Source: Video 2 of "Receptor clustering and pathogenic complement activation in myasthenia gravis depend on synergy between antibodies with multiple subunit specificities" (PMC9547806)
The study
The authors isolate monoclonal antibodies against the acetylcholine receptor (AChR) from patients with myasthenia gravis and test, singly and in pairs, what they do to the receptor, to complement and to neuromuscular function.

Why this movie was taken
It belongs to a live-imaging assay of AChR on the cell surface, free of immune destruction. HEK cells were transfected with human AChR subunits (α-GFP, β, δ, ε). Red is fluorescent α-bungarotoxin, which labels the extracellular part of the receptor; GFP is not shown. The treatment is a pair of antibodies, bG402 (anti-β, IgG4) and aG112 (anti-α, IgG1), 2 µg/ml each. Confocal, 40× air objective, 37 °C; stacks of 8 planes, about 3 frames per minute. Cells were imaged for 10 min before and 10 min after antibody addition; it is unsure which part the 32 frames cover. Single panel, no clock or scale bar. White arrows mark fixed positions; their meaning is not stated.

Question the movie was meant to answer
Does the distribution of labelled receptor on the cells change over time with this antibody pair, and if so how and where?

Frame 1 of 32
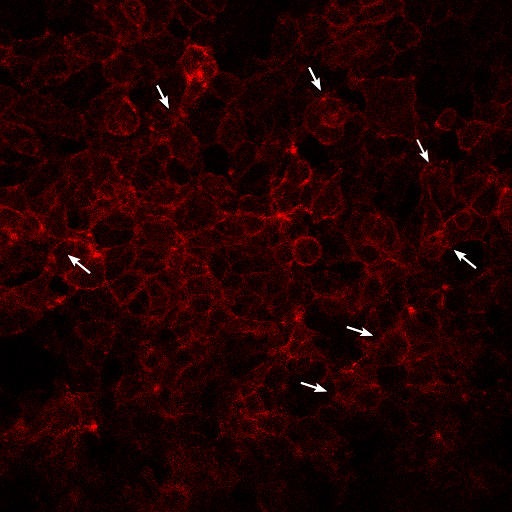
These HEK cells carry human adult-type muscle AChR, a pentamer of two α subunits with one β, δ and ε. At the neuromuscular junction it opens when acetylcholine binds, and rapsyn and its partners pack it densely under the nerve terminal. Rapsyn is not among the transfected components here, so the receptors are probably only loosely anchored and free to diffuse. α-Bungarotoxin sits at the extracellular acetylcholine sites and reports where receptor is. The experiment asks whether two antibodies can rearrange it. A bivalent anti-β IgG can at most join receptors in pairs, since each has one β, while anti-α can link them into chains. Together they could in principle build a branched network, without any complement or immune cells.

For now the receptor is mostly spread along the plasma membrane. Thin, nearly continuous outlines trace many cells, and one rounded cell shows an almost even ring. Labelling varies between cells, as expected from uneven transfection, with one cell much brighter than its neighbours. The few bright patches lie mainly where cells meet, where overlapping membranes may add signal, so they need not be clusters. Widespread puncta are absent, including at the arrows. This resembles a pre-clustering state, but one frame cannot tell whether antibody is already present.

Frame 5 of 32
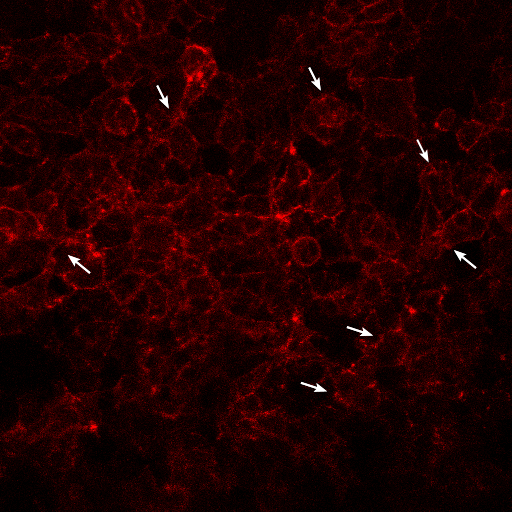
In a few cells the receptor has begun to look less evenly spread, gathering into small spots along the membrane, while most cells still carry it as a thin continuous outline. Over these roughly 80 seconds the clearest spots appear on cell edges bordering the gaps near the two lower arrows, where one strengthens step by step from about frame 3. Fainter ones show at the upper right arrow and on a small cell nearby. The rounded cell keeps its nearly even ring, and the bright patches at cell contacts stay in place, so those existed beforehand.

Local spots without general loss of the outline would fit diffusing receptors being caught into small crosslinked groups, which grow as more join. That is still a guess: some outlines in the lower part of the field also sharpen or fade, so a slight focus shift could bring existing spots into view. If crosslinking is under way, spots should multiply and brighten while the membrane between them dims.

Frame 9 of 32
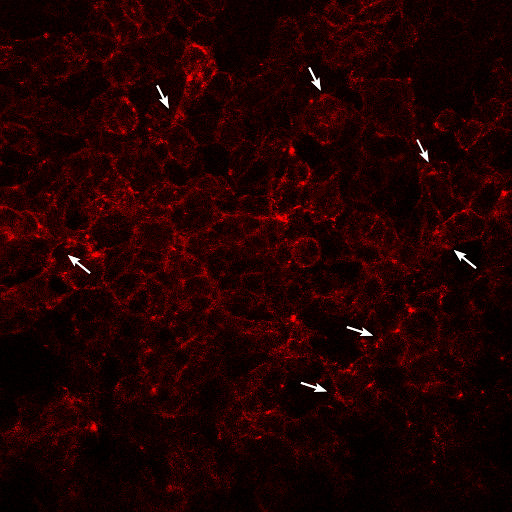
Receptor is gathering into spots quickly now, with bright spots about a third more numerous than 80 seconds ago, although much still lies spread along the membrane. On the cell below the upper middle arrow, a separate spot appears where the edge had only faint label. Beside the upper right arrow, a hazy patch condenses into a bright streak. At the left arrow, a small spot becomes distinct by about frame 7, just beneath the labelled cell edge, and stays. Puncta by the two lower arrows persist, and more now stand out among the crowded cells left of centre.

Small crosslinked groups capturing diffusing receptor would probably give this piecemeal pattern, but endocytic vesicles forming near the membrane could look similar. Total label has not fallen, which favours rearrangement over loss. The rounded cell keeps its ring at nearly the same brightness and thickness, so a general focus change is an unlikely source of the new spots. The corner of the large angular cell is brighter too, but receptor was already concentrated there at the start.

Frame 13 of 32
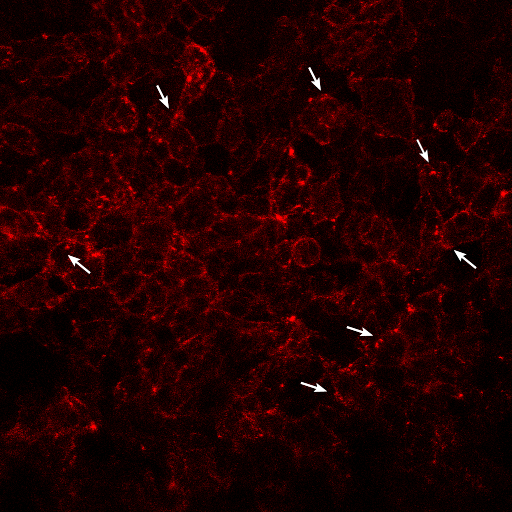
Receptor clustering continues across many cells, and some membrane is turning from a smooth outline into a beaded one. Separate puncta line the cell edge beside the lower right arrow, where label was more diffuse. Near the upper left arrow, a hazy arc has resolved into a distinct spot by about frame 12 that persists. In the centre, a curved stretch of membrane has drawn into a smaller arc, with receptor massed in a bright spot at its lower end. The crowded cells left of centre keep gaining small spots that stand out from fainter membrane.

Receptor between spots may be feeding them, as expected if crosslinked groups capture diffusing neighbours. Bleaching could also dim the outlines, but total label has dropped only slightly and would not explain spots that strengthen and stay. The cell below the upper middle arrow has one discrete spot so far, with the rest of its top edge only streaky. The rounded cell still keeps its ring, so the response is uneven, perhaps because receptor mobility or antibody access differs.

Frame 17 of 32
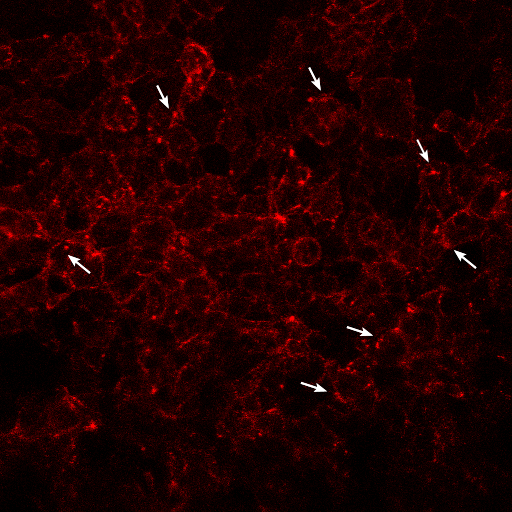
Receptor clusters are now consolidating more than multiplying: the rise in spot number slows while existing accumulations become more compact. At the tip of the upper left arrow, hazy label along the cell process condenses into a distinct spot by about frame 15 and stays, a second spot alongside the one just below it. Beside the upper right arrow, the streak and its neighbouring puncta look like one short bar. Receptor is also building up at the cell edge by the right-hand arrow.

Merging would fit antibody-linked groups that remain mobile and stick on contact, because both carry free binding sites, though no fusion is seen directly. The left arrow's spot has become round and is now separated from the cell edge by a thin unlabelled gap, so it could be a cluster on the upper surface or an endocytic vesicle.

Many smooth outlines are fainter while spots hold or gain brightness. Since the rounded cell's ring has lost hardly any label, uniform bleaching cannot account for much of this, and receptor being drawn into clusters fits better. Local focus changes could still contribute.

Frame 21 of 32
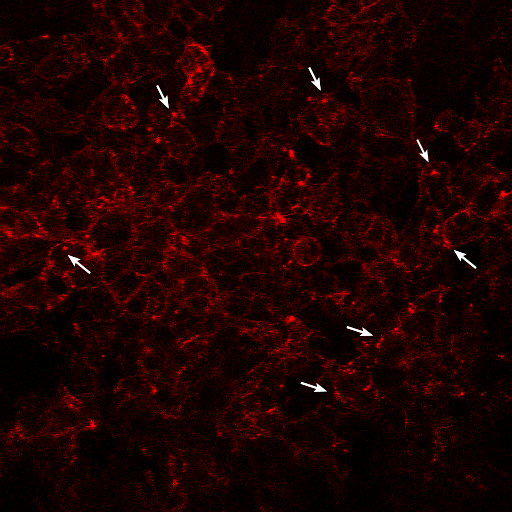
Receptor clusters keep tightening, with spots appearing about as often as others fade or join. Beside the upper right arrow, the short bar has drawn in to a compact spot. On the cell below the upper middle arrow, a second spot now stands apart from the older one along the same edge. By the right-hand arrow, receptor at the edge of the cell bordering the dark gap has brightened into a distinct patch. Near the upper left arrow, the separate spots are sharper, with fainter label between them.

Crosslinked receptors probably rearrange into denser patches as free antibody arms find partners, although clustered receptor being taken into pits could also look compact. Fine puncta also show across the face of the flat cell just above the rounded one, so clustering is not confined to edges, where membrane is seen side-on.

The left arrow's spot stays clear of the cell edge and creeps slowly. That could be a surface cluster sliding over the cell or a vesicle beneath it. Receptor has not emptied from smooth membrane, and the rounded cell keeps its ring.

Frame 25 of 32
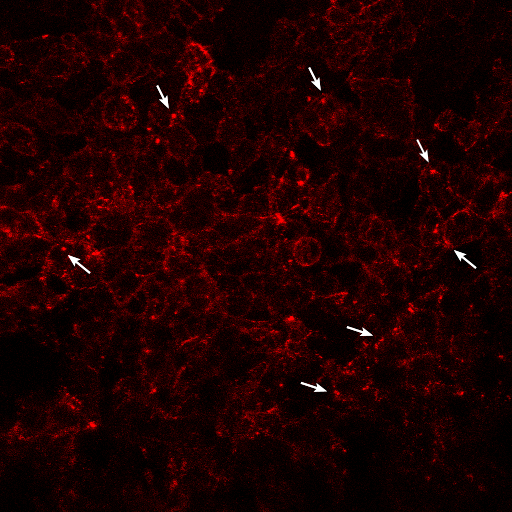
Receptor clustering has slowed to a near plateau, with existing groups persisting and tightening while few are added. The clearest change is beside the lowest arrow, where receptor along a curved stretch of cell edge has condensed into a compact spot by about frame 24, while the nearby outline has become patchier. In the brightest cell, label is breaking into coarse patches, and the process that ran toward the upper left arrow has faded along most of its length, leaving the spot at its end.

Stability would fit crosslinked patches that are too large to diffuse far. In other cultured cells, antibody crosslinking confines AChR to much shorter, slower paths (PMC4220116). Attachment to the cortex or to coated pits could also hold them. The spots at the upper left and upper middle arrows hold their places, but the left arrow's spot keeps drifting slowly away from the cell edge beside it. Surface sliding and early uptake would both fit, so internalization is neither shown nor excluded.

A small ring with a bright spot has become clearer in the centre and could be a bleb or small cell. The rounded cell keeps its ring, so plenty of receptor remains outside visible clusters.

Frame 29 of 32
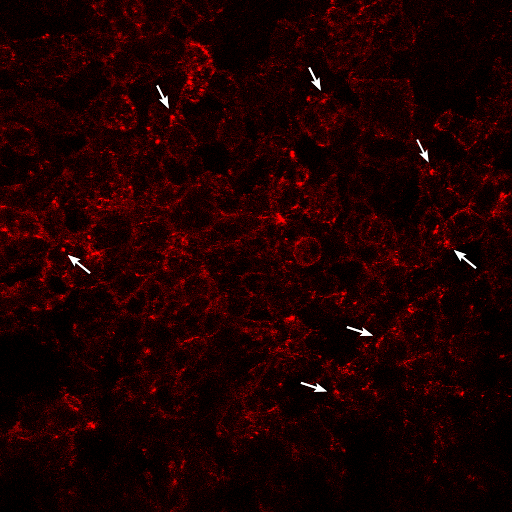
Receptor clustering has changed little over these roughly 80 seconds: established groups persist, and spots are gained and lost in equal numbers. The spots at the upper left arrow persist, and receptor at the upper right arrow remains a small compact spot. Puncta also remain along the cell edges by the two lower arrows. Such persistence fits multivalent crosslinks, where losing one antibody arm does not free a receptor held by others.

The rounded cell still has a nearly continuous ring. Its outline is brighter than those of several cells that did cluster, so too little receptor is an unlikely reason. Antibody may occupy sites there without bridging receptors, or the taut surface and cortex of a rounded cell may limit movement; neither can be tested here.

The left arrow's spot now lies clearly inside the cell outline. Since it appeared about seven minutes ago it has moved roughly a quarter of the rounded cell's diameter, partly along the edge and partly away from it. That is slow for transport along microtubules and could be a surface cluster sliding, but an endocytic vesicle cannot be ruled out.

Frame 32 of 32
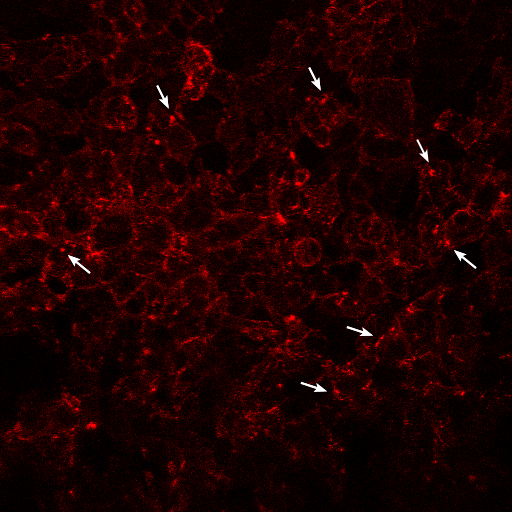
Receptor clusters stay in place over this last minute, with no new wave of clustering. The spots at the upper left arrow, with its lower companion, and at the left arrow persist, as do the puncta by the two lower arrows. At the upper right arrow, receptor looks looser and more divided again, so compaction there may not have been stable fusion. The rounded cell's ring is slightly fainter and broader, which suits a small focus change; it has become a little grainier over the whole recording but never gained discrete bright spots.

Over roughly ten minutes, then, bright puncta became about two and a half times as numerous in most of the labelled field, at cell edges and on some cell faces, while much receptor stayed diffuse and total label fell by only about a tenth. This fits a network in which anti-α links receptors into chains and anti-β joins those chains. The movie cannot prove that: it shows neither antibody alone nor a marked moment of addition. Toxin signal also cannot separate surface patches from vesicles just beneath, and the left arrow's spot, now apart from the cell edge, could be either.

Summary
HEK cells carry human adult-type AChR in their plasma membrane, probably free to diffuse because no rapsyn was transfected. Each pentamer offers two α sites and one β site. Bivalent anti-α could therefore link receptors into chains and anti-β could join the chains, with no need for complement or immune cells. At the start, toxin-labelled receptor formed mostly smooth outlines, with some bright patches already present. Puncta increased from the first frames: half of the rise in bright spots was reached by about 2.5 min (frame 8) and nine tenths by about 6 min (frame 19). Until about 4 min (frame 13) spots mainly multiplied; afterwards they mainly tightened, then persisted to the end, at about 10 min. Bright spots ended about two and a half times as numerous. Total label fell by only about a tenth, so receptor was redistributed more than lost. Much receptor stayed diffuse, and the rounded cell kept its ring. Local capture of diffusing receptor by crosslinked groups fits this course. Apparent mergers remain uncertain, and the compact spot at the upper right arrow loosened again.

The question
Yes for redistribution, no for its cause. Smooth outlines give way to lasting puncta over most of the labelled field, at cell edges and contacts and on some cell faces, not only at the arrows. Comparing frame 1 with frames 9, 17 and 32 shows this best at the upper left arrow and its lower companion, at the left, right and upper middle arrows, and by the lower arrows. The rounded cell's ring stays nearly as bright and as thin until the last minutes, so general bleaching or defocus cannot produce the change. The movie cannot show that the antibody pair causes clustering, or that both are needed: addition is unmarked, and no untreated or single-antibody cells appear. There is no quiet baseline, and 32 frames span about 10 min, so this is probably the period after addition. Internalization is neither shown nor excluded.

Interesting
1. The rounded cell resists clustering, although its ring is brighter than many outlines that became beaded. That argues against sparse receptor; membrane tension or the cortex of a rounded, perhaps mitotic, cell might limit clustering. Confidence is low, from one cell. Test: relate clustering to GFP level, cell shape and a mitotic marker.

2. Most clusters barely move once formed, as expected if crosslinking confines receptor; antibody is known to restrict AChR movement in CHO cells and to trigger its uptake there (PMC4220116). The left arrow's spot is an exception: it forms just beneath the cell edge, separates from it by about frame 15, and travels roughly a quarter of the rounded cell's diameter in 8 min. It could be a sliding surface cluster or an early vesicle. Test: clathrin imaging with an acid wash or surface quench, FRAP, and latrunculin.

3. Several spots grow out of earlier hazy label, at the upper left, upper right and lowest arrows, so clusters may seed where receptor or folded membrane is already concentrated. Others, such as the first spot at the upper middle arrow, appear where label was faint. Confidence is low, because membrane seen edge-on looks brighter. Test: a membrane dye with full three-dimensional imaging before and after addition, beside monovalent Fab controls.

